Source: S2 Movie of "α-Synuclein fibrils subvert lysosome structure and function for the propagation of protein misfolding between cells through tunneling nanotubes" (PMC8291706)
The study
The authors use cultured cells, mainly the mouse catecholaminergic neuronal line CAD (kept undifferentiated), to study how alpha-synuclein fibrils, protein aggregates linked to Parkinson disease, interact with lysosomes and pass between cells. One part asks when and where added fibrils might act on the soluble alpha-synuclein already inside a cell.

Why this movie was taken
It is the control for a companion movie in which fluorescent fibrils are added just before filming. Here the CAD cells are transiently transfected with alpha-synuclein-GFP (green), a reporter of soluble alpha-synuclein, and receive no fibrils. The authors count bright green puncta as aggregates of the reporter. There is one panel and one colour (488 nm laser, live spinning disk microscope). Each frame is a maximum projection of 21 slices, 0.48 µm apart (about 9.55 µm in total). Frames are 15 min apart; the printed clock runs from 00:00 to 04:00 hr. Scale bar 10 µm.

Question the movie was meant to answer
Without added fibrils, does the distribution of alpha-synuclein-GFP inside the cells change over 4 h, and if so, how?

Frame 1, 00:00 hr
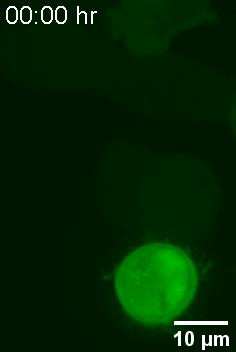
The CAD cell in focus here holds its alpha-synuclein-GFP mostly in a soluble, dispersed form, which is the starting pool this control has to follow. Alpha-synuclein is a small, largely disordered protein that moves freely in the cytosol and binds reversibly to curved, acidic membranes such as vesicles. From other work, fibrils can act as templates that convert this soluble protein into aggregates. With no fibrils added, any puncta that form would have to come from overexpression, the cell's own handling of the protein, or the imaging itself.

The reporter fills the rounded, roughly 15 µm cell and reaches into fine surface projections, either filopodia or retraction fibres. It is stronger on one side, where the cell may be thicker or the nucleus may hold more or less of the protein; a projection through depth cannot separate these. Small dim patches probably mark organelles that exclude it. A few faint specks are present, but no strong puncta stand out as aggregates. The neighbours express far less, as expected from uneven plasmid uptake in transient transfection. The round shape could mean weak attachment or approaching mitosis, and one frame cannot decide between them.

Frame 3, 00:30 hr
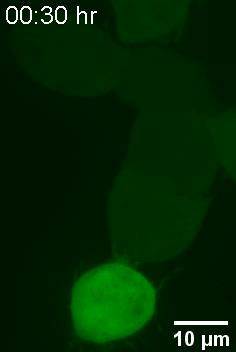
The alpha-synuclein-GFP pool in the bright cell stays soluble over this half hour, while the cell turns and shifts. At 00:15 the strong side seen earlier resolves into a compartment edged by a thin dark line, with two brighter lobes inside. This makes a simple thickness difference less likely; it is probably the nucleus, which a protein this small can enter, though a membrane fold is possible.

That compartment and a dark, reporter-excluding patch, perhaps a vacuole, both shift clockwise by 00:15. By 00:30 the compartment border is lost and the reporter looks nearly even, but a similar dark patch lies farther round the same way, roughly 65-85° per 15 min, so the loosely attached cell is probably rolling. Rolling could stack nucleus and cytoplasm in the projection; nuclear envelope breakdown would also mix the pools, but no spindle or chromosome mass is evident.

The cell moves about 9 µm, its fine projections rearrange, and it sits against a dim neighbour. The dim cells are already gaining reporter: signal above background rises by more than half in the adjoining cell and about doubles in others, while the bright cell stays level. New synthesis and GFP maturation after transfection could explain this, but so could a change in cell height. The faint specks do not grow into bright puncta, so I see no sign of spontaneous aggregation yet.

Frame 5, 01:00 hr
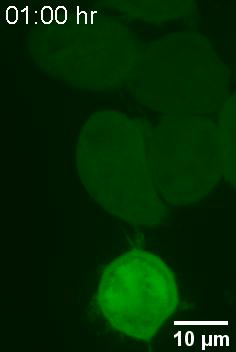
The alpha-synuclein-GFP still behaves as a soluble pool divided between compartments. At 00:45 a broad bright lobe returns with a sharp edge against dimmer, mottled cytoplasm. By 01:00 the reporter spreads over wider, softer-edged bright areas. A lobe several micrometres across that changes shape this fast is unlike a compact aggregate, and no bright puncta appear. Its return makes the nuclear envelope breakdown I raised at 00:30 less likely; the even look then was more probably the cell's orientation.

A thin, reporter-poor line now runs just inside the cell margin. It could be the envelope of a large nucleus or peripheral membranes such as ER, so calling the bright lobe nuclear remains tentative. Small dark spots are probably organelles that exclude the reporter.

The nearest dim neighbour bends around another cell and pulls away, opening a gap of 4-5 µm. Fine projections reach into this gap, and the expressing cell becomes pointed there and at a process on the opposite side, suggesting adhesions under tension. That neighbour's reporter keeps climbing, by about half over this half hour, while the bright cell's does not; continued synthesis is the simplest reading.

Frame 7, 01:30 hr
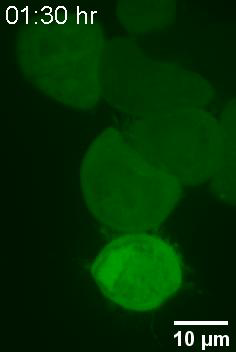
The expressing cell re-forms contact with its dim neighbour, while its alpha-synuclein-GFP remains a soluble pool. The gap is still about 6 µm at 01:15, bridged by the tuft of fine projections. By then the cell has lost its point on the opposite side, so an adhesion there probably released. By 01:30 both cells have moved in, the gap is nearly closed, and a faint thread trails behind the expressing cell like a retraction fibre. Pull through the projections could explain this, though the neighbour's own advance contributes.

Inside, the broad lobe narrows to a wedge with a sharp, straight edge against a large, rounded, dimmer area. This weakens my nuclear reading of the lobe: it could equally be thick cytoplasm pressed beside a nucleus holding less reporter.

The neighbour and the cells above it go on gaining reporter steadily, whatever shape they take, whereas the bright cell does not; this smooth rise favours synthesis over a change in height. No bright puncta appear in the bright cell. One tiny speck in a dim cell at the edge of the group needs to persist before it counts as an aggregate.

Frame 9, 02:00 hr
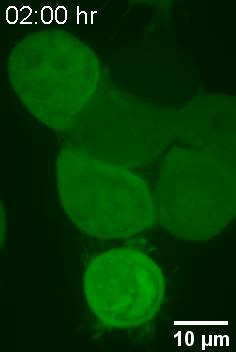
The alpha-synuclein-GFP remains a soluble pool, but its pattern in the bright cell now reopens the mitotic reading. At 01:45 a narrow reporter-poor line separates two broad brighter zones; by 02:00 the line is curved and the brightest zone lies on the opposite side of the cell, which has rounded up. A metaphase plate seen edge-on, with organelle-poor spindle regions beside it, could give this pattern, as could a nuclear border or membrane folds. No chromosome separation is visible and there is no DNA marker. Long tufts on opposite sides at 01:45 are replaced by 02:00 by tufts toward the neighbour and on the far side, so the cell's attachments keep remodelling.

The rise in reporter is shared by the neighbours, not confined to one cell: the nearest gains about a third and the expressing cell farthest up the group more than half in this half hour, while the bright cell stays level. Continuing synthesis explains a smooth, cell-by-cell rise better than a shift into the imaged depth. The cell farthest up now shows two clear round exclusions, probably nucleoli. No persistent bright puncta appear, and the 01:30 speck cannot be followed.

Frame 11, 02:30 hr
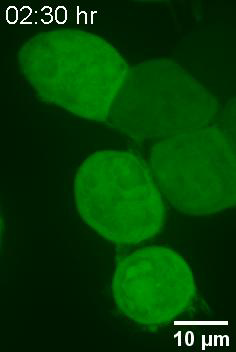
The alpha-synuclein-GFP stays soluble, and the bright areas in the cell followed since the start are again transient. At 02:15 two broad bright zones lie apart, with branching reporter-poor lines between them and a dimmer sector; by 02:30 they are reduced to a small band and a soft patch inside a thin curved border. Such branching and loss of pattern, with no division, weakens the simple metaphase-plate reading from 02:00. Cytoplasm wedged around a lobed nucleus or folded membranes, seen as the cell turns, is likelier, though mitosis is not excluded.

The cell shifts about 5 µm, mostly by 02:15, and then its neighbour closes on it, leaving a short strand of projections between them. That neighbour meanwhile detaches from the dim cell above, first stretching fine fibres across the opening gap.

The neighbour and the expressing cell farther up have gained reporter so steadily that by 02:30 they nearly match this cell, which has not changed much. A rise this smooth in cells that bend and move differently points to reporter build-up; neither a general imaging shift nor a change in height explains it well. One faint central speck appears in the followed cell at 02:30, too weak to call an aggregate.

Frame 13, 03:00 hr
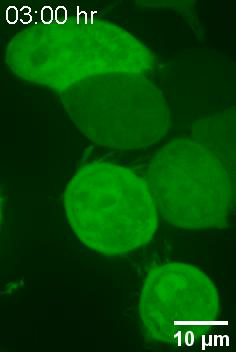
The alpha-synuclein-GFP remains a soluble pool, while the cells keep trading contacts. The cell followed since the start moves about 5 µm and its gap to the neighbour reopens, still spanned by sparse fine projections. That neighbour first extends toward the dim cell above, then by 03:00 rounds up and withdraws, leaving fibres on that side; this sequence suits retraction fibres better than exploring filopodia. Farther up, an expressing cell lengthens and curves around the shifting dim cell, probably because soft bodies with weak attachment mould to each other.

In the followed cell the broad soft zone narrows to a lobe with a sharp edge inside a thin, reporter-poor curve, and a second bright strip appears near the margin. Such reshaping fits cytoplasm folded around a nucleus or membranes, not a growing aggregate. A central speck like that of 02:30 is visible at 02:45 but cannot be followed confidently by 03:00. It stays faint, so evidence for aggregation remains weak.

The followed cell is no longer the strongest: the neighbour and the expressing cell farther up gain another fifth in reporter and overtake it, consistent with continued synthesis. The neighbour shows a round exclusion ringed by brighter signal at 02:45, perhaps a nucleolus. A small reporter-positive cluster lies outside the cells by 03:00, near a cell at the edge of the view, and could be shed membrane or drifting debris.

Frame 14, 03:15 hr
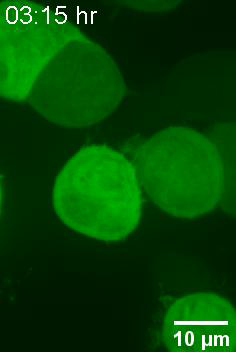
The alpha-synuclein-GFP stays soluble while the group pulls apart. The cell followed since the start moves about 7 µm away from its neighbour and partly leaves view, and their gap widens from roughly 6 to 16 µm. The strand of projections no longer spans it, leaving only tufts on the departing cell, so the last tethers probably released. The neighbour instead flattens against the moderately expressing cell beside it, which loses its pointed corner and rounds up. Farther up, the expressing cell and the dim cell it cups move about 9 µm and turn together, so their contact holds better than their grip on the substrate.

The sharp-edged lobe in the departing cell is replaced by faint streaks within 15 min, further evidence against a compact aggregate. The neighbour, now clearly brighter than the departing cell, swaps patches for curved bands, probably membranes and cytoplasm rearranging as it turns. A very dim cell body comes into view beside the departing cell, either entering the field or rising into the imaged depth.

I see no bright intracellular puncta. The reporter-positive cluster outside the cells at 03:00 is reduced to a few dimmer flecks, so it is loose material, shed membrane or debris, rather than an aggregate forming in a cell.

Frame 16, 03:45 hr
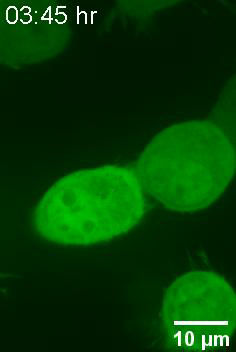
The alpha-synuclein-GFP remains soluble, and its distribution now suggests interphase nuclei that admit it. In the brightly expressing central cell, the curved bands give way by 03:30 to mottled signal with one clear round exclusion. By 03:45 the cell is an oval about 20 µm long, with several exclusions of 1-3 µm set in bright signal. These are probably nucleoli, whose dense packing keeps the reporter out, although vacuoles are possible without a nuclear marker. Nucleoli disassemble in mitosis, so the rounding of this cell at 03:15 was probably loose attachment.

Its moderately expressing neighbour shows similar exclusions on its upper side at 03:30, then a brighter oval with a dark spot on its lower side at 03:45, consistent with rolling or nuclear rotation. The two cells stay linked as an arching process seen at 03:30 disappears. The paired cells farther up keep moving away, and the dim one rounds up. No persistent bright puncta form.

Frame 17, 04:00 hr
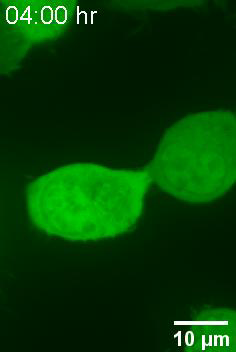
The alpha-synuclein-GFP ends the 4 h still soluble, with no persistent bright puncta in the cells visible here. The brightest central cell blurs its clear round exclusions into mottling, leaving one distinct near its lower edge. A thin curved line now partly surrounds this region, supporting a nuclear border around nucleoli, though vacuoles remain possible. The moderately expressing neighbour shows similar rounded structures inside a curved border, so both nuclei probably admit the reporter and turn with their cells. In mouse neurons, soluble alpha-synuclein-GFP likewise occupies cytoplasm and nucleoplasm (PMC9736441).

The neighbour shifts about 3 µm away, and the central cell draws out a tapered process at their contact, lengthening to roughly 23 µm. This suggests that adhesion between them holds under tension. The separate lower cell withdraws about 7 µm, mostly out of view, and shows only short projections on the part still visible.

The central cell has climbed to about ten times its starting signal above background, and its neighbour to several times, probably through continuing synthesis. A rising supply of soluble protein therefore did not by itself produce obvious aggregation in this small sample; the changing patterns inside cells are better explained by movement and internal rearrangement. Cells leaving view and faint, untrackable specks limit that conclusion.

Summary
CAD cells expressing alpha-synuclein-GFP keep it as a largely soluble pool while loosely attached bodies roll, bend and trade contacts, and while most of the visible cells fill with reporter. At 00:00 one rounded cell carries most of the visible reporter and its neighbours are dim. In that cell, broad bright zones with sharp edges appear, move and dissolve between frames (00:15-03:00), too fast and too large for compact aggregates. They probably reflect cytoplasm, nucleus and folded membranes changing orientation, and no division is seen. Its fine projections hold and lose neighbours: the gap opens by 01:00, nearly closes by 01:30, reopens by 03:00 and widens by 03:15 as the cell departs. Meanwhile the neighbours brighten steadily from the first half hour; two nearly match the first cell by 02:30 and exceed it by 03:00, and the central one ends about ten times above its starting signal. It shows round exclusions, probably nucleoli in a nucleus that admits the reporter (02:45, 03:30-04:00), and by 04:00 draws out a tapered process toward its neighbour. Faint specks, such as one at 02:30-02:45, never grow into persistent bright puncta.

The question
Partly answered. Without fibrils, the reporter shows no clear change from dispersed to punctate: cells are diffusely filled at 00:00, 01:00, 02:30, 03:15 and 04:00. In the companion movie with fibrils, compact puncta stand roughly 40-75% above their surroundings late in the 4 h; the speck followed here reaches only 10-15%. The pattern within cells does change, through moving bright zones and shifting exclusions, and the level rises strongly in several cells, but these changes look like reorientation, rearrangement and probably synthesis rather than aggregation. Even a large rise in soluble protein, with imaging, did not produce obvious puncta here. The limits are few cells, some leaving view, faint specks that cannot be tracked, and a roughly 9.5 µm depth that may miss part of a rounded cell. The control was also filmed with coarser depth steps and a third as often as the companion movie, so small or brief puncta would be easier to miss.

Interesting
First, all four neighbours that could be followed brighten smoothly, about seven- to fourteenfold above background on the display scale while in view, and the first bright cell does not. This probably means continuing synthesis at different stages after transfection. Confidence is fairly high, because the rise is steady through changes of shape and the cell edges do not sharpen with it. In the companion movie the cells instead dim by about a tenth, so the two movies also differ in expression stage. A co-expressed red reference protein, full-depth stacks and a cycloheximide control would test it.

Second, alpha-synuclein-GFP probably enters the nucleus but is kept out of nucleoli (02:45, 03:45, 04:00). Soluble alpha-synuclein-GFP is known in the nucleoplasm of mouse neurons (PMC9736441), so nuclear protein would also be available; confidence is moderate, since vacuoles could look similar to nucleoli. A live DNA dye and a nucleolar marker would decide, with GFP alone as control.

Third, reporter fills fine projections between cells, and a reporter-positive cluster lies outside cells at 03:00, with dimmer flecks at 03:15 and a compact one at 03:30. Retraction could leave membrane containing alpha-synuclein; confidence is low, because drifting debris is possible and similar bright material appears outside cells in the companion movie. Faster imaging with a membrane dye, and unlabelled recipient cells, would show whether fragments are shed and taken up.

